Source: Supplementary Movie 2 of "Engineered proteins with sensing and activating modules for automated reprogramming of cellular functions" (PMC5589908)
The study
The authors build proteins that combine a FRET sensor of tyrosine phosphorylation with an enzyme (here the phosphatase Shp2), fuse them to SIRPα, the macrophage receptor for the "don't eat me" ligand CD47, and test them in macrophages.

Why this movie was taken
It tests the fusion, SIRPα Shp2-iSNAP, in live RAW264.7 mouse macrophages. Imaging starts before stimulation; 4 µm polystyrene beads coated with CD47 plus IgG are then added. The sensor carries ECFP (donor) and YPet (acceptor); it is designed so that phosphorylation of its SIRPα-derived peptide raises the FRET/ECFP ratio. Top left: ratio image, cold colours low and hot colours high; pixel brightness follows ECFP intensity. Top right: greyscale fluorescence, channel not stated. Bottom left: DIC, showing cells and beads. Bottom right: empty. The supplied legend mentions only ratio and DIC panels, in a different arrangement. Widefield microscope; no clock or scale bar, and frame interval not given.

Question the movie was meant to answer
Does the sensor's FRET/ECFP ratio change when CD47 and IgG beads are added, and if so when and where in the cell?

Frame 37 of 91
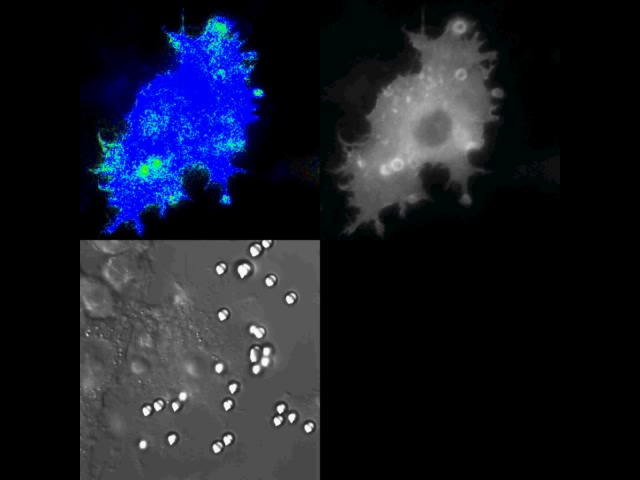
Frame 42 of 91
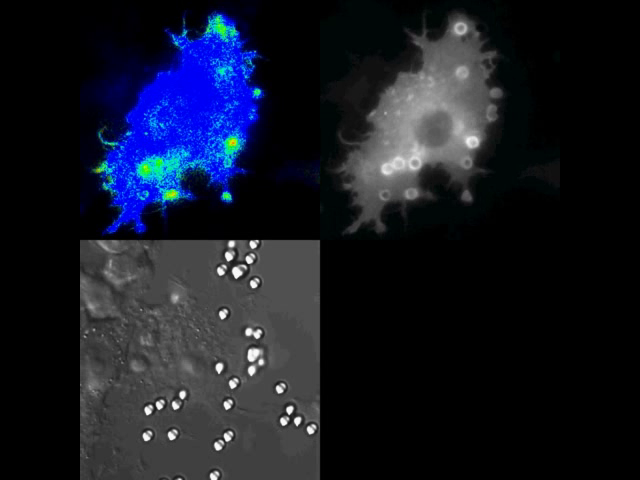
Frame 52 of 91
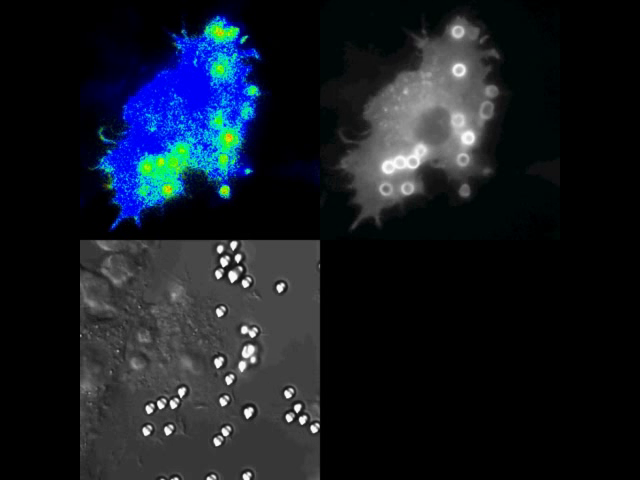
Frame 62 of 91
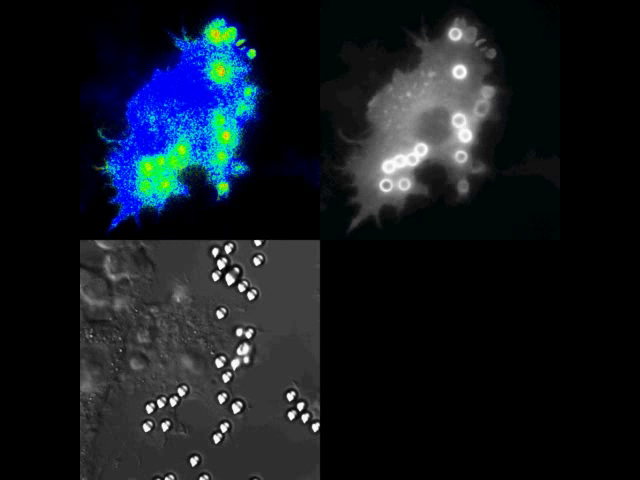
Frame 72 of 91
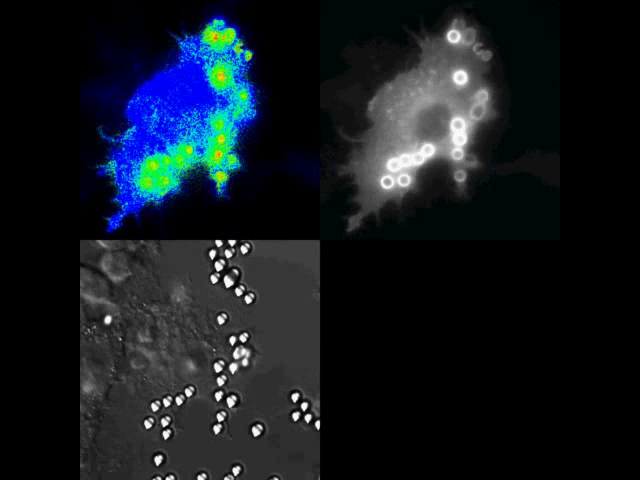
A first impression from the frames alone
One contact goes from a hollow ratio annulus to a filled hot disc. Seen: at frames 42-49 this bead has a thin raised-ratio ring around a lower-ratio centre, although its neighbour is already hot across the whole disc. The annulus persists to about frame 60. Its centre fills by frames 62-70, when it resembles its neighbours. Inference: phosphorylation may start at the cup rim and later cover the base or the enclosed membrane, or a fully wrapped bead may look filled in widefield. Equal-sized beads show both patterns, so a fixed lens effect of the bead is not a complete explanation. The hollow-to-filled switch could be a readable stage marker for each contact. It also qualifies the summary's remark that the highest ratios often lie at bead centres.

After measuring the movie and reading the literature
One bead's FRET ring fills; cause untested
One of 18 tracked bead contacts on a single macrophage shows a faint, unsteady hollow ring of raised sensor signal that later becomes a filled spot, and blurred widefield light from an evenly active membrane could produce either pattern.

What decides the cause, optical sections and raw channels, is absent from this file. I can therefore say what is seen, and only weigh explanations.

When a macrophage touches a CD47 bead, the sensor gathers around the bead and its FRET ratio rises. The first reader saw one contact rise as a ring and later fill, and proposed this as a stage marker for each contact.

The pixels partly agree. There is one new image about every five frames, so the hollow period is four images. About the ratio centroid, the annulus exceeds the centre by 10, 12, 6 and 21 hue units at frames 42, 47, 52 and 57, then -1 and lower from 62. About the fluorescence ring, image 52 is filled and 57 hollow again. The centre has only 9-12 pixels, and equally strong hollows occur at 8-13% of positions in images 42 and 47, though nowhere in pre-bead frame 25.

It is not general. Of 152 bead-images in 18 tracks, 7 are clearly hollow: two are this contact, two are T4 and three are single images of others. Thirteen tracks never pass the threshold. All come from one cell. A marker for each contact is not supported.

Projection is my favoured account, at about 60%. This contact has the darkest fluorescence centre in the table at 47-57, whereas its filled neighbour is nearly filled in fluorescence too. Among weak contacts the two patterns correlate (Spearman -0.50, repeated measures not corrected). A blurred shell of uniform ratio can look hollow or filled. A PP1-pretreated cell also shows ratio rings by eye.

Several results go against it. The fluorescence hole persists after the ratio fills. T0, T11 and T12 have comparable fluorescence holes but hot centres; T4 and T14 are briefly hollow over filled fluorescence. The model's typical hollow is smaller than measured, and it predicts a filled pattern at the very earliest contact. PP1 rings may be residual phosphorylation. Noise (20%) and rim-first phosphorylation (10%) remain possible.

FF mutant beads with bright rings stay low in the printed still, so the overall rise needs the tyrosines; that does not explain the hollow. The paper reports the local rise but no radial sequence. The nearest known result is FcγR clusters moving from edge to centre on flat bilayers. The same order for SIRPα on beads would be new, but one unsteady contact does not show it.

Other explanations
1. Noise or centring error, about 20%. For: 9-12 centre pixels, sign at 52 changes with centring, hollows as strong at 8-13% of positions in the same image. Against: none as strong in frame 25, and the ring coincides with the gray ring in three of four images.
2. Rim-first phosphorylation, later reaching the base, about 10%. For: the target's inner edge exceeds its centre in three images before filling; four other tracks have one or two hollow images, some weak or early. Against: 13 of 18 tracks never exceed +5; the target is filled at 52 about the gray centre and hollow again at 57; widefield cannot separate rim, equator and base.
3. ECFP/FRET blur mismatch as the main cause, about 7%. For: a 13% wider FRET blur made centres hotter in the model. Against: FF mutant beads have bright rings but uniformly low ratio, though that still is clipped at 1.7. Untestable without raw channels.
4. Sensor crowding or local pH, about 3%. PMC2978719 reports sensor-independent FRET changes during phagocytosis; not testable here.

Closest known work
Nearest: PMC4789268 (opened, passages): FcγR microclusters form at the pseudopod leading edge, recruit Syk, then move to the contact centre (TIRF, IgG bilayer). Same edge-then-centre order; differs in receptor, flat geometry and readout (position of clusters, not FRET). What would be new is an edge-to-centre order for SIRPα peptide phosphorylation on beads, and that is not established here.
PMC5589908 (source, opened): same sensor and beads, local ratio rise, no radial sequence.
PMC2978719 (opened, passages): FRET in concentric regions around forming phagosomes, cAMP sensor, with a control showing sensor-independent change.
PMC5380344 (opened, passages): Rac1/RhoA FRET at the efferocytic cup; no hollow/filled stage seen in the passages.
PMC8418531 (opened, passages): ratio artefacts at thin, dim cell edges; method only.
PMC7948798 (abstract only): 3D imaging of cup formation and sinking phagocytosis.

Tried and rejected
Panel misregistration: masks align within 0.5 px. Pre-bead texture: no equal hollow in frame 25. Hole search from 52 onward: best position drifted off the bead, so discarded, including its null percentages, which my first version wrongly used. A general hollow-then-filled stage: not supported, 13 of 18 tracks never exceed +5. The gray-hole account as a complete explanation: also rejected, because T0, T11, T12, T4 and T14 contradict it in single images and the target's own gray hole persists.

